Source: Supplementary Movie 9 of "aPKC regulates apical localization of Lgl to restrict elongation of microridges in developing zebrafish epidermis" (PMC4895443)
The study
The authors image microridges, actin-based protrusions on the apical surface of peridermal cells (the outermost epidermal layer), in zebrafish embryos. They test whether the cell polarity regulators aPKC and Lgl, and non-muscle myosin II, have a role in how these structures form.

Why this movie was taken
It is the wild-type recording at higher time resolution, made for comparison with embryos in which aPKC is knocked down. Living, anaesthetised embryos are filmed by confocal microscopy at about 21 hours post fertilization. Clones of peridermal cells express LifeAct-TagRFP, which labels F-actin; it is shown in greyscale, so brighter means more labelled F-actin. There is one panel. The yellow box marks the area enlarged in the next movie. Frames are 30 s apart (2 per min), 100 frames, so about 50 min in all, played at 6 frames per second. No clock or scale bar is visible in the first and last frames.

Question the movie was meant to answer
What form do the apical actin structures take in a wild-type peridermal cell at this stage, and how, if at all, do they change over minutes?

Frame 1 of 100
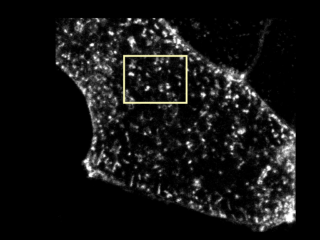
The periderm is the embryo's outermost epithelium, and its cells build actin-filled protrusions on their free apical surface while junctional actin holds them to their neighbours. In mature fish epidermis these protrusions are long, winding microridges. At about 21 hours the surface is still young, and the experiment asks what form its actin takes and whether that form lasts over minutes, as a baseline for embryos lacking aPKC, a polarity kinase that may act with Lgl and myosin II on these structures.

This cell's apical actin is mostly in separate puncta, with LifeAct concentrated in scattered dots and small clusters and little signal between them. The puncta probably are short, peg-like protrusions seen end-on, since peg-dominated surfaces are known from 19-hour periderm (PMC7535935), although endocytic or cortical actin patches could look similar. A few short rods lie near the borders, and one longer structure near one end of the cell looks like puncta joined in a double row under one bright cap, but no ridge network exists. F-actin is also enriched along the cell's edges and at its corners, as expected for junctions under tension. The black surroundings are mostly neighbours outside the clone, although one adjoining cell has faint puncta and a border. Whether puncta persist, merge or turn over cannot be judged from one frame.

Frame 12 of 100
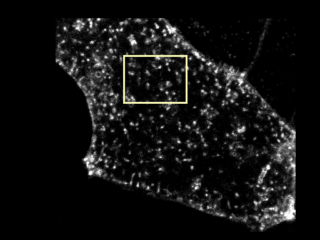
The cell keeps its punctate apical pattern over about 5.5 minutes while continually remodelling the actin inside it. In the boxed area, many puncta hold their positions for several minutes but change in strength: two of the brightest at the start fade steadily, losing about a third and well over half of their peak signal, and a neighbouring cluster changes shape and dims without extending into a ridge. That fits actin assembling and disassembling within anchored structures, probably through local shifts between nucleation and severing, more than puncta travelling across the surface. The whole field also dims slightly, but by far less than these puncta.

Below the box, the central apex gains distinct puncta toward the end of the interval, either new assembly or a slight shift of the curved surface into focus. Larger structures last longer: the long rod, now clearly two parallel lines of F-actin under a bright cap, and several short rods along one border remain recognisable, though rods near one corner break up or fade. A small actin ring near the concave edge persists and becomes clearer; it could surround a vesicle or a membrane pit, but LifeAct alone cannot tell. No net joining into ridges is evident.

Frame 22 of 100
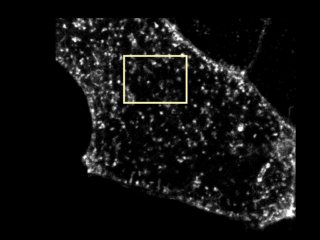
The cell keeps remodelling its apical actin structure by structure, and over these 5 minutes it gains no ridges. In the boxed area, one compact punctum gradually stretches into a short, faint streak and a nearby cluster becomes more rod-like, while a cluster on the far side dims. Because the stretched punctum weakens as it lengthens, it is probably redistributing or losing filaments, or tilting over as a peg, rather than maturing into a ridge.

Other sites gain F-actin: two bright puncta appear just outside the box toward the concave edge and last for several minutes, which favours local assembly over flicker. Across the cell, an irregular cluster condenses steadily into one round, bright spot, suggesting that neighbouring puncta can coalesce, or that one outgrows the rest. The long rod stays in place without lengthening, but F-actin becomes concentrated at its ends. The small ring survives most of the interval, then becomes less distinct.

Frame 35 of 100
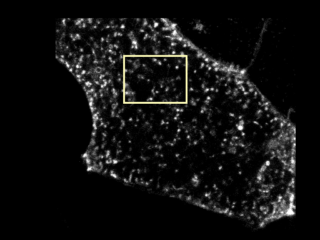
The cell is replacing apical actin structures locally: some lose F-actin while others form nearby, and over these 6.5 minutes it still builds no ridges. In the boxed area, the faint streak fades and leaves a small punctum at one end, while a compact central punctum loses about half its strength but stays in place beside a dim, diffuse cluster. Meanwhile, new puncta brighten on the side facing the central apex, some briefly joining into a short, bent rod that is already weaker by the end. Loss and gain so close together argue against a general focus shift or bleaching, and fit independent local cycles of actin assembly and disassembly.

The long rod is also not permanent. Its end nearer the lower border loses its bright cap and its two parallel lines blur together, while the opposite end stays bright, so filaments are probably being lost unevenly along it. The condensed bright spot persists as a longer-lived assembly. The small ring near the concave edge sharpens again at the same site, so its earlier blurring was not disassembly; another small ring becomes visible beyond the box, but its identity remains open.

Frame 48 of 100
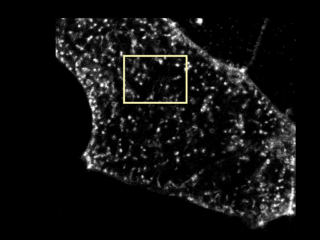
The cell's apical actin can link into short rods, but most of these links don't hold. Between the two small rings near the concave edge, neighbouring puncta join within about two minutes into a bent rod, which then breaks up and leaves a compact bright cluster. Fusion therefore looks reversible at this stage, perhaps because filaments bridging the puncta are severed faster than they are stabilised. Near the far border, by contrast, two neighbouring blobs merge into one short, straight rod that stays in place to the end of the interval. The first ring is partly hidden as a row of puncta forms beside and across it, while the second ring persists.

In the boxed area, the diffuse cluster resolves into several distinct puncta that last for minutes, so assembly can restart where signal had weakened. The condensed bright spot, which I called longer-lived, breaks up into an elongated row, and the long rod dims and thins.

Thin, nearly straight fibres also appear near the lower border, one reaching far into the cell. They are probably cortical bundles beneath the protrusions, newly assembled or brought into focus, rather than ridges.

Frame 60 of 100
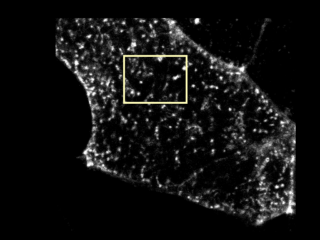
The cell is still reshaping its apical actin in both directions, and after 30 minutes no ridge network has formed. In the boxed area, a faint streak on the side away from the concave edge strengthens into a compact, bright rod, while the nearby puncta cluster grows dimmer and more diffuse. Below the box, new F-actin bridges two puncta into a hooked rod that lasts at least three minutes, and one compact punctum in the central apex extends into a short chain as puncta brighten in line with it. The short straight rod near the far border also holds, without lengthening. Elsewhere, the row left by the condensed spot loosens, and two short rods near the far border become round puncta, so elongation isn't a one-way step.

The long rod broadens into a looser band, and its persistent bright end resolves into a small ring that stays put. A compact cap can therefore open into a ring, perhaps as filaments clear from its centre.

The long fibre stays traceable and keeps nearly the same slight curve, so the cortex around it is not visibly pulling it sideways over these six minutes.

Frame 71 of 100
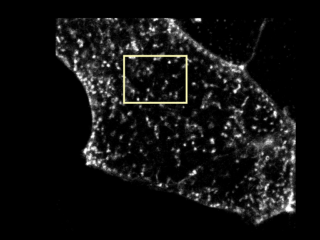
The cell goes on trading F-actin between short-lived apical structures, and at about 35 minutes it still has no connected ridges. In the boxed area, the compact rod that had just strengthened shrinks to a weak remnant, so becoming a rod did not stabilise it, and a second, thinner rod nearby splits into two puncta. Near the far border the opposite happens: separate puncta join within about two minutes into a bright, hooked rod.

Gain and loss also occur close together. Beside the branched cluster near the dense actin meshwork, several round puncta brighten progressively over the second half of the interval, while a bright pair near the lower corner fades within about two minutes. This again fits local assembly and disassembly better than a whole-surface focus change. The persistent ring barely moves, so some structures stay anchored while their surroundings turn over.

The long fibre bows further and loses continuity: its middle stretch fades almost to background, while a bright spot nearly doubles in strength on the part nearer the lower border. The bowing suggests cortical movement or lost tension. Filaments may be gathering in the spot through contraction or new assembly, although a punctum overlying the fibre would look similar.

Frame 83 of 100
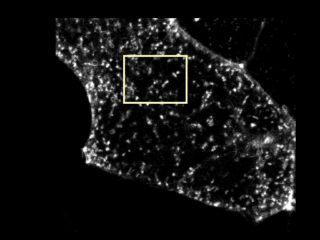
The cell still links puncta into short chains and rods without extending them into ridges, about 41 minutes in. In the boxed area, scattered puncta become a loose row over about three minutes. Beside this row, the two puncta left when the thinner rod split join again into a short, bright rod, while the cluster on the side toward the concave edge dims. A link can therefore re-form at a site where it was lost, probably by new actin bridging the same two puncta, although small shifts of the puncta may contribute.

Elsewhere, the hooked rod near the far border gives way to a thinner curved one, and several round puncta in the central apex weaken. The short straight rod near the far border has now kept its place for more than 20 minutes without lengthening, so links differ greatly in stability.

The bright spot on the bowed fibre weakens by only about a quarter, while the fibre's faded middle becomes traceable again, so its break was not lasting disassembly. Near the concave edge, a short, straight rod forms along a line of puncta and meets the small ring, which is clear again at its original site; the rod persists for at least three minutes. It is probably another link between puncta, though a cortical bundle coming into focus would look similar.

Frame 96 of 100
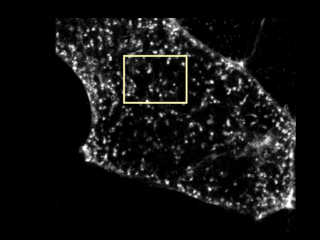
The cell is still starting, reshaping and losing apical actin structures independently, and at about 47.5 minutes its surface remains punctate with short rods, not ridges. In the boxed area, the row and the bright rod beside it last about two more minutes, then separate into weaker puncta. Linking has failed there again, probably because the bridging filaments are lost sooner than they are stabilised.

Between the bowed fibre and the lower border, where the cortex held little F-actin, several discrete puncta brighten. The brightest rises from background within about 1.5 minutes and has lost half its signal two minutes later, so a single punctum can run through assembly and loss in a few minutes. It does not split off from a visible neighbour, although a small focus change could contribute. Another punctum brightens on a faint arc that was already there, giving a small hook.

A bright punctum near the dense meshwork shrinks away, while a compact rod forms nearby. The bowed fibre stays traceable. The straight rod near the concave edge shortens and is lost, but the ring it met remains, so rings outlast the links formed beside them.

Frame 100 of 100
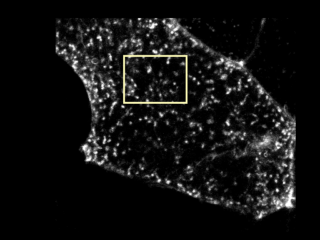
The cell ends the recording as it began, with a mostly punctate apex whose F-actin is still turning over. Most of the puncta that had brightened between the bowed fibre and the lower border weaken within two minutes, including the one on the faint arc. Assembly there was brief, though a small focus change could contribute. Below the box, a thin curved fibre fades as discrete puncta brighten beside it. In the boxed area, the puncta become fainter and more dispersed, while one compact cluster holds its place.

The rod near the concave edge survives and brightens at one end, and the rings near that edge and near the dense meshwork also persist, so lifetimes differ widely.

Over about 50 minutes, this wild-type cell made short links repeatedly but no ridge network. Many links lasted only minutes, yet the straight rod near the far border held for about 30 minutes without growing. Link lifetime alone therefore doesn't explain the missing ridges; durable rods probably also fail to recruit further puncta. Other work reports that aPKC restricts microridge elongation (PMC6704121), which could act on either step, but this movie alone cannot test that.

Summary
A peridermal cell makes apical protrusions from actin filaments that are constantly assembled, bridged and dismantled, while actin along its junctions holds it to its neighbours. At the start, the labelled cell's F-actin sits mostly in separate puncta, probably short pegs seen end-on, with a few rods. By 10.5 min many puncta have faded and others have appeared, while one long, double-lined rod is bright at both ends. At about 19 min neighbouring puncta join into a bent rod and separate again within about two minutes. By 29.5 min the long rod has loosened into a band, its remaining cap has opened into a ring, and a long, slightly curved fibre crosses the sparse lower cortex; it bows further by 35 min. A row in the boxed area forms by 41 min and breaks up before 47.5 min. At 49.5 min the apex is still punctate, with short rods and rings. Junctional F-actin persists throughout. The whole cell drifts by about a quarter of the box's height, so the fixed box does not follow exactly the same cortex. The whole field also dims by about a sixth over the first 10 min and recovers by about 35 min, probably from focus or illumination; the local gains and losses are larger and go in both directions.

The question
The movie answers this clearly for form, in one cell: wild-type apical actin at this stage is mainly puncta, with short rods and no connected ridges (frames 1, 22, 60, 83 and 100). It also shows that individual structures change over minutes while the overall pattern type persists. With drift removed, the correlation of the central apex with itself falls to about 0.7 after 5 min, 0.5 after 10 min and 0.3 after 20 min. Joining and breakup are best seen around frames 35–48 and 64–96.

The answer is partial on mechanism. LifeAct cannot separate protrusions from cortical or endocytic patches, and a single view cannot fully exclude focus changes. One wild-type cell also says nothing by itself about what aPKC, Lgl or myosin II contribute. The companion recording without normal aPKC (Supplementary Movie 11) shows long, winding ridges from its first frame, so the absence of ridges here is not a limit of the imaging.

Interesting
1. Small actin rings are among the most stable structures. One near the concave edge is found at the same site from the first minutes to the end, and the long rod's bright cap opened into a ring that lasted about 25 min. Rings could be actin around pits or vesicles, or hollow bases of protrusions. I am confident that the rings exist and last, and fairly confident of the cap-to-ring change. Imaging LifeAct with membrane and clathrin markers, in fast z-stacks, would test what they are.

2. The long fibre runs toward the dense meshwork, and they look continuous in frame 100, beside cortex with few puncta. It became more bowed after about 30 min, which does not suggest rising tension along it. The fibre might be a contractile bundle that competes for actin or excludes protrusions, but both could simply lie in a deeper focal plane. Confidence is low to moderate. Myosin II imaging, laser cutting and z-stacks would help.

3. Rod lifetimes differ widely. The long rod survived more than 20 min, and a short straight rod near the far border held for about 30 min without lengthening, while many links lasted only a few minutes. Stability and growth may therefore be controlled separately. Some rods may carry more crosslinker; keratin is an unlikely stabiliser this early, since it was absent from pegs at 19 hours (PMC7535935), but the plakin periplakin was already there. I am confident that lifetimes differ, but not why. Tracking with crosslinker and plakin markers would test this.

